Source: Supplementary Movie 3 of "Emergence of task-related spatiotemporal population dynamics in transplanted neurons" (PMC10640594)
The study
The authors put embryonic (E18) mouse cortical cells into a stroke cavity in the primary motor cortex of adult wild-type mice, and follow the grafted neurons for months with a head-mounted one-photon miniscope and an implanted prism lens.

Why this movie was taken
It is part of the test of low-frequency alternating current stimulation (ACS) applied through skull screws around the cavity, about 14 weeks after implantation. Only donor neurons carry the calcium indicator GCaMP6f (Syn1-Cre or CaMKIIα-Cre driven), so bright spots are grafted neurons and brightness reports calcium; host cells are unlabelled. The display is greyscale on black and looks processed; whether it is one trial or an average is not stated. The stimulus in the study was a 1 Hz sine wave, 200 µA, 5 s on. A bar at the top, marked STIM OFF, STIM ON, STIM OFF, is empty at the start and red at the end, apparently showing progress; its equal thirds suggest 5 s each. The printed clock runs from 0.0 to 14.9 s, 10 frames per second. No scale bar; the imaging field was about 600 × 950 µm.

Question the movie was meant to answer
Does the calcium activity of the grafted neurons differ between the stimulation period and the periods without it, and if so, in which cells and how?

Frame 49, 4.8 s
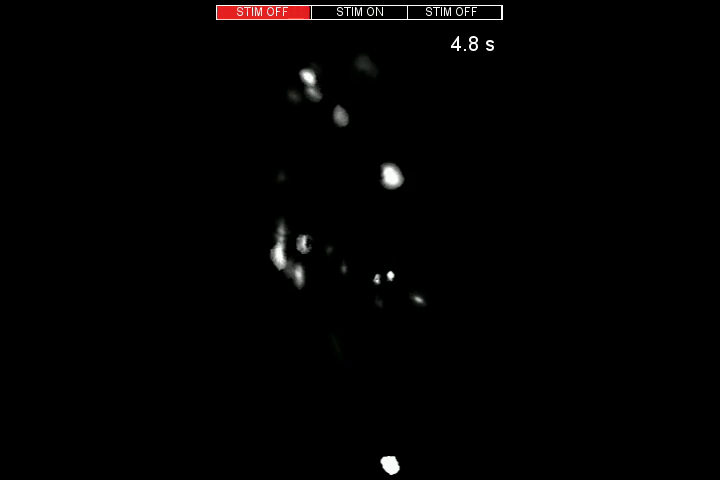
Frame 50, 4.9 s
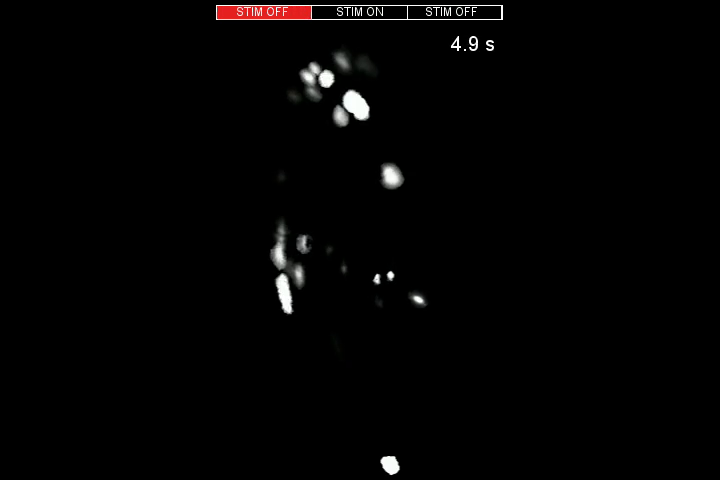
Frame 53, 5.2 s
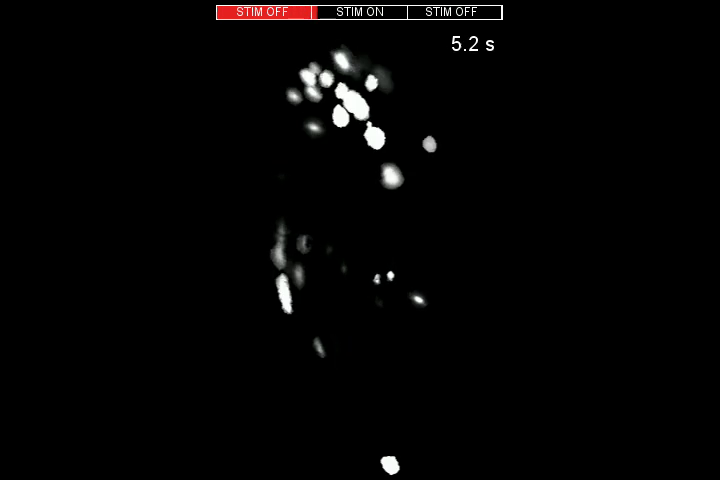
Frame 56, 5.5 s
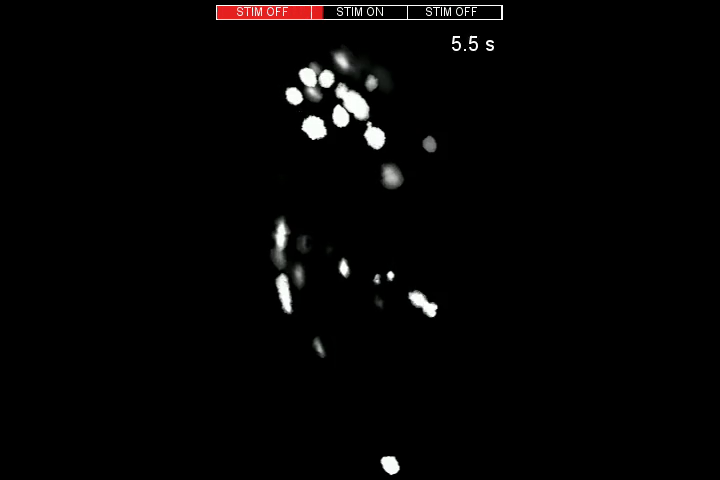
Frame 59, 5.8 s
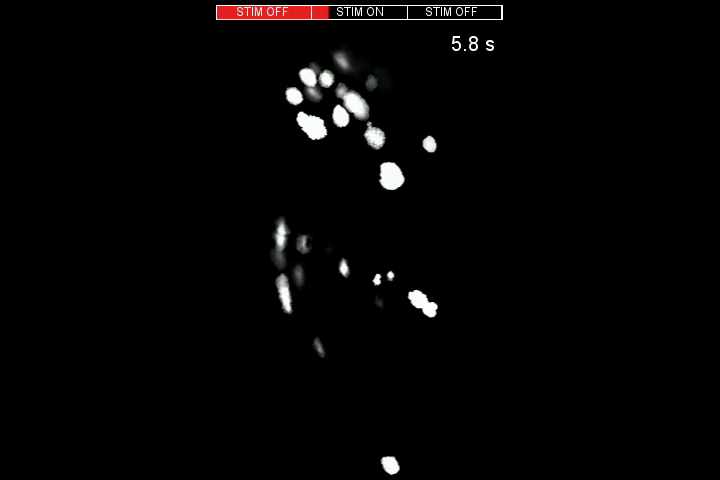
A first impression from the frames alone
One cluster of adjoining neurons has its strongest firing at both stimulation boundaries, ON and OFF. The notes treat the 4.8-4.9 s and 9.8-10.1 s events separately, but matching positions show they involve the same neurons. The large cell lights at 4.8 s and saturates at 10.1 s. The lower profile goes from dark to saturated at 4.9 s, is nearly dark at 9.7 s and saturates again by 10.1 s. Activity in between is weaker or partial (about 5.4, 6.6, 7.3 and 8.1 s), and the cluster fades to dark by the end. Inference: these cells may respond to the change of state (gating transient, small DC step, or host sensory or arousal input at switching) rather than to the sine itself. Two coincidences in one trial may still be chance, and overlapping footprints could exaggerate the joint firing.

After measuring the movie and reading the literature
Five neighbouring grafted signals rise near both switches
In one trial, 5 of 40 grafted-neuron signals, all touching, rose within 0.3 s of both the marked start and the marked end of a brain stimulation; none rose within 0.3 s after both marks, and one trial cannot separate a response to switching from chance.

The tests that would settle this, repeated trials, sham edges and the current on the camera clock, cannot be run from one movie. What follows is one trial.

Seen: 6 of 40 signals rise within 0.3 s of both the marked start and end of stimulation, and five of the six are the touching elongated group. The first reader's stronger wording, that the cluster fires most at both boundaries, holds for 2 of 5 components, the lower tail and the large cell. The lower profile is two components, and its head fires comparably at 6.5 s. The uppermost cell peaks at 5.4 s. The bridge is mainly active at OFF. In the large cell, the OFF jump is about 4.3 times the ON jump.

Timing speaks against a response to the marks as printed. The cluster rises 0.1-0.2 s before ON, and two components lead OFF. Requiring rises in the 0.3 s after each mark leaves 0 of 5; moving both marks 0.2 s earlier gives 5 of 5. Thirteen of 35 signals across the field also begin before ON, so a late display is possible but unproven.

Specificity cuts both ways. Across the field, firing at ON does not predict firing at OFF: 6 of 22 against 5 of 18, and only 1 of 17 outside the cluster. There is no general edge-responding class here. Within the cluster the pairing is unusual: 4 of 150 joint shifts match it, and once the ON burst is granted, a strong local burst falls in 8% of later windows, 31% by a looser criterion. These tests followed the observation. A ±0.1 s window keeps 2 of 5 cells and a higher threshold 3 of 5. Without stimulation, Video 1 also yields paired local bursts 5 s apart. Touching footprints may inflate the count of five, although decays differ.

The paper cites this movie for increased co-firing. Its Fig. 5b includes rows peaking near +5 s, some in the unmodulated block, but no clear ON-plus-OFF class. Its ANOVA stops at the end of stimulation, and Fig. S4 gives depth only. In intact mouse cortex, visual trains evoke onset and offset calcium transients. What would be new is that pattern in a graft under electrical current.

I judge coincidence or late-train activity in a bursting local group most likely (60%), switching responses 20%, OFF-only recruitment 15%, cross-talk 5%. Cause and mechanism are untested. The authors' existing 20 repeats per mouse could decide.

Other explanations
1. Change-of-state response of these five signals (gating transient, DC step, or host sensory or arousal input), about 20%.
For: two abrupt events about 5 s apart; the large cell and tail near dark before each; if both marks are 0.2 s late, 5 of 5 rises follow both edges within 0.3 s; host axons enter the graft.
Against: with the marks as printed, 0 of 5; bridge and upper cells are weak at ON; head also fires at 6.5 s; n = 1 trial. Mechanism wholly untested.

2. OFF-only rebound or late-train recruitment, with ON the general burst, about 15%.
For: OFF dominates the bridge and large cells; 11 of 40 ROIs hit OFF; several Fig. 5b rows peak near +5 s.
Against: tail and head rise before OFF.

3. Demixing or optical cross-talk makes one or two sources look like five, about 5% as the whole cause, but may reduce the true count below five.
For: touching footprints jumping in the same frame.
Against: decay constants differ (bridge 0.44 s, large 0.70-0.98 s, tail 0.92-0.95 s) and so do event ratios. It does not explain the timing.

Field-wide electrical artefact: unlikely; 29 of 40 ROIs do not hit OFF and decays look like calcium.

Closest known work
Nearest opened paper: PMC11002944 (passages read). Mouse visual cortex, Thy1-GCaMP6s: visual trains gave transient activation at onset AND offset; ICMS gave sustained activation, then depression. Same: calcium transients at both edges of a train. Differs: intact host cortex, population signal, sensory rather than electrical drive. Left as new, if real: such a pattern in grafted neurons under epidural 1 Hz current. It cites Hughes and Kozai 2023 (onset and offset transients with amplitude-modulated ICMS), which the title search did not find and I did not read.

PMC10640594 (opened; source): plots peaks near OFF in Fig. 5b, names no edge-responding cluster.

PMC12921363 (searched within): pulsed cortical stimulation; rebound named only as future work.

Abstract only, not opened: PMC8057817 (auditory OFF responses); PMC10232809 (0.5-20 Hz AC on cerebellum).

The searches found no ON/OFF edge responses in grafted neurons; they cover only open papers.

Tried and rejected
Weighted NMF unmixing returned nothing; I used unique-pixel traces and rise-time clustering. Back-extrapolation of clipped amplitude was unstable (720-1917 for the large cell), so only the rim ratio is quoted. My earlier estimate that a chance OFF hit is 'about 7% per group and not rare over eight groups' is withdrawn: measured, it is 8% (at least 4 of 5) to 31% (at least 3 of 5). Field-wide flash rejected. Video 2 (reaching, no stimulation) only viewed; Video 4 (blood flow) not opened.

